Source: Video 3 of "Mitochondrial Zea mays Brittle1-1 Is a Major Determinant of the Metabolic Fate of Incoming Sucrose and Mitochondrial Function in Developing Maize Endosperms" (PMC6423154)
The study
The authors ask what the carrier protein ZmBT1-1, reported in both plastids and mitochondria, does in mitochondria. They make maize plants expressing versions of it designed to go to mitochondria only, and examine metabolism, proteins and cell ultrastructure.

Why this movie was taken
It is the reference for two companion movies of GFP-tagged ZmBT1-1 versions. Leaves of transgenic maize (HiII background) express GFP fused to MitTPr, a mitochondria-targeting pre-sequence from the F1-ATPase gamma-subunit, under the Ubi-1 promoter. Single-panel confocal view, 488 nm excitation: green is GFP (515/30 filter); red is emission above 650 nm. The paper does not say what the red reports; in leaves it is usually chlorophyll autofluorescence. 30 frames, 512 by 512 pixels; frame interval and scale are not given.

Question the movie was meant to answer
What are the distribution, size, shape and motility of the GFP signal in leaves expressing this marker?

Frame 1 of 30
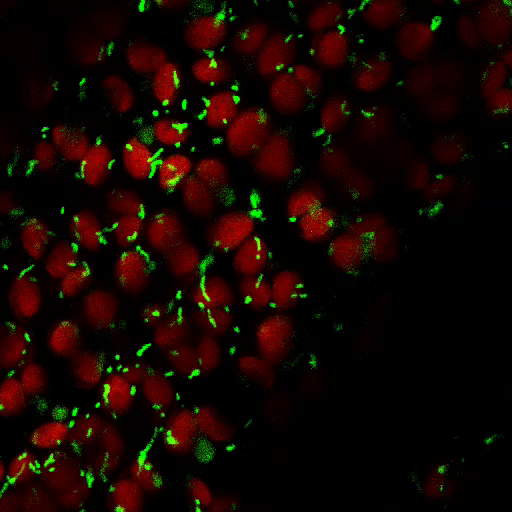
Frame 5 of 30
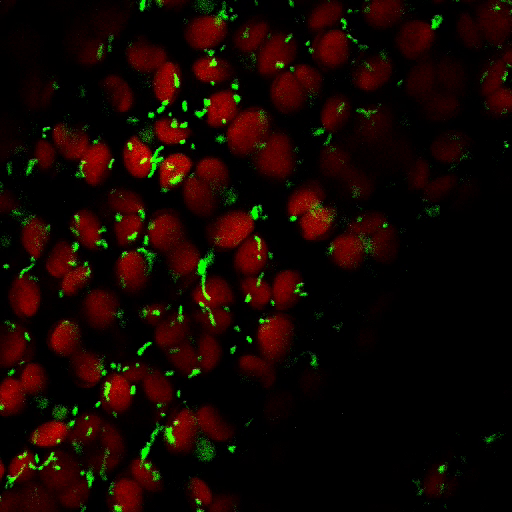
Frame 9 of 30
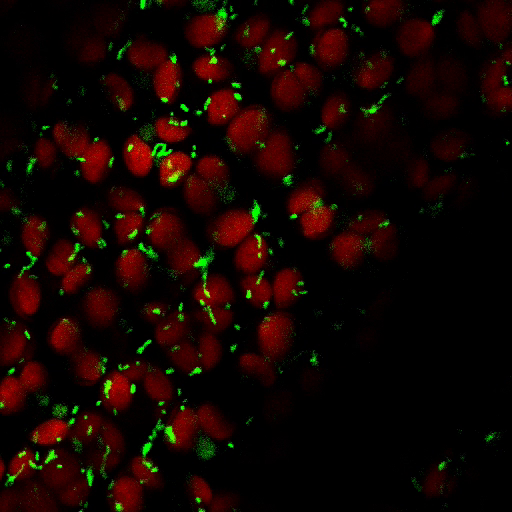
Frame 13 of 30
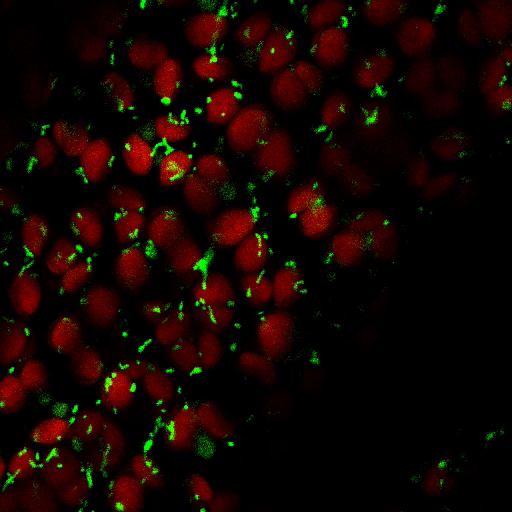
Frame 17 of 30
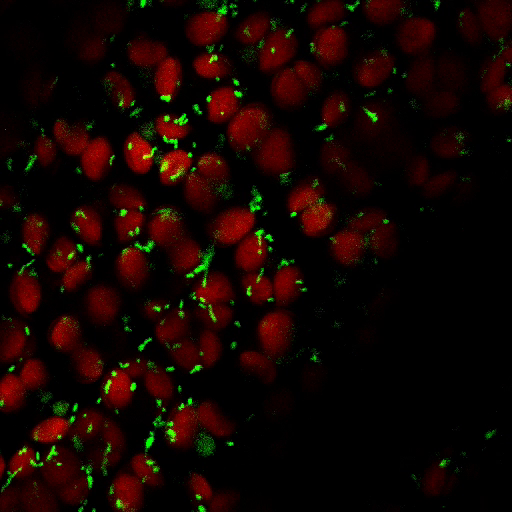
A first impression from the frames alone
Immobile, faint, grainy round GFP bodies without detectable chlorophyll. Seen: several rounded GFP bodies, roughly half a chloroplast across, dimmer and grainier than the mitochondria, keep their place and approximate size throughout. Neighbouring mitochondria move in the same gaps. Their stability argues against passing out-of-focus mitochondria. Inference: they could be swollen mitochondria with diluted matrix GFP, chlorophyll-poor plastids importing some of the fusion, or another GFP-containing or autofluorescent compartment. This matters because the marker is the reference for mitochondria-only targeting.

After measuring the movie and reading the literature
Stationary dim round green bodies among mitochondria
In one movie of a maize leaf with green-labelled mitochondria, four dim, round bodies two to three times as wide as a mitochondrion stay nearly in place between the chloroplasts throughout; they may be swollen mitochondria, but no test in the paper or the movie identifies them.

The tests that would name these bodies (an untransformed leaf, a membrane-potential dye, a plastid marker, a z-stack) are not available, so their identity stays open. What can be said is what is seen.

Most of the green in this maize leaf is thin mitochondria between red chloroplasts. Among them, four dim, rounded bodies persist in all 30 frames; a fifth fades, and a possible sixth is uncovered when crossed rods move away. After drift correction they are 13-18 pixels wide (the fading one 10), against about 5 for mitochondria and 26 for chloroplasts.

Several parts of the first description weaken. The grain is mostly detector noise. Two of the four (A and D) carry extra red that matched controls cannot resolve. The bodies shift by 1-4 pixels in the tissue frame, the fading one by 5. Most important, staying still is not special: 24 of 82 compact mitochondria, or 34 with looser linking, also keep their place. Neighbours mostly move around A, B and C, but 5 of 9 beside D are still. Stability therefore does not by itself exclude defocused mitochondria.

What separates the bodies is size, roundness and low brightness. Their edges are sharper than most chloroplast edges, and the largest has a broad plateau, so simple blur is unlikely for A, C and D. Chloroplasts are almost free of green, which argues against general plastid import but not against import into rare unpigmented plastids. Three bodies (A, C, D) hold roughly the green of two to four compact mitochondria, a rough figure because mitochondria saturate. Swollen or fused mitochondria fit best, at about 45%. An autofluorescent inclusion is next, at about 25%. No swelling or fusion was watched, and no cause was tested.

The companion movies show no clear counterpart, 0 of 2, but they are dimmer and carry other constructs.

The paper never mentions the bodies; it calls distribution and motility identical in all three movies. Figure 8 and all five supplemental figures were viewed, and none shows GFP leaves. The nearest opened paper reports immobile expanded mitochondria in Arabidopsis under low oxygen; another reports large round ones in ageing grapevine leaves. If these four are mitochondria, what is left as new is the species and their scarcity among normal-looking ones.

The caution is modest: in one field, the reference marker channel contains at least four bodies that do not look like typical mitochondria.

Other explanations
1. Autofluorescent or other non-mitochondrial compartment (vacuolar, phenolic or lipid body), about 25%. For: diffuse, static green haze without mitochondrial shape appears in Videos 1 and 2; the red excess of A and D could be broad-band emission. Against: no equally round body in those movies. Fading does not discriminate, since autofluorescence also bleaches. Deciding test, untransformed leaf, is missing.
2. Chlorophyll-poor plastid importing some fusion protein, about 15%. For: size; red excess in A and D. Against: chloroplast interiors have median green 3 (75th percentile 7) against 38-94 in the bodies, so only unpigmented plastids would import; B and C show almost no red; the A and D excess overlaps matched controls. Deciding test, plastid marker, is missing.
3. Ordinary mitochondria or a still cluster out of focus, about 15% (likeliest for E and B). For: E halves in brightness, B fluctuates; many mitochondria are still, so stability does not exclude this, contrary to the first reader; body edges of 3.5-5.5 px are blunter than small mitochondria (2.2 px, sharpest quartile only). Against: body edges are sharper than most chloroplast edges (median 7.4 px); C has a broad plateau; local red sharpness changes by only a few per cent, so no gross focus drift explains E's fading.
4. Drift, codec or static artefact: rejected for the bodies' existence; they follow the tissue and no adjacent frames are identical.

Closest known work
Nearest: PMC4585081 (opened by keyword). Same: matrix-GFP mitochondria, enlarged, some as 'relatively immobile expanded discs'. Differs: Arabidopsis seedlings under deliberate low oxygen, where all mitochondria expand.
PMC4092070 (opened by keyword): large, round, slower mitochondria in senescent grapevine leaves. Differs: species, ageing leaves.
PMC8112837 (opened by keyword): small depolarised mitochondria removed by autophagy; not a match.
PMC9695410 (search result only): some mitochondrial proteins are dual-targeted to plastids; bears on rival 2 only.
PMC6423154 (source, opened): not mentioned.
Left as new if mitochondrial: maize, and 4 enlarged bodies among mostly thin mitochondria. Bahaji 2011b was not opened.

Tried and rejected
Immobility as the distinguishing feature: rejected; 24-34 of 82 mitochondria are also still. Structural grain: mainly noise. Strict immobility: shifts of 0.8-5.4 px. Chlorophyll in A and D: excess seen, overlaps matched controls, unresolved. Focus drift behind E's fading: no local sharpness change. Bleaching as proof of GFP: not discriminating. Repeat in companion movies: none. Size in micrometres: no scale bar.

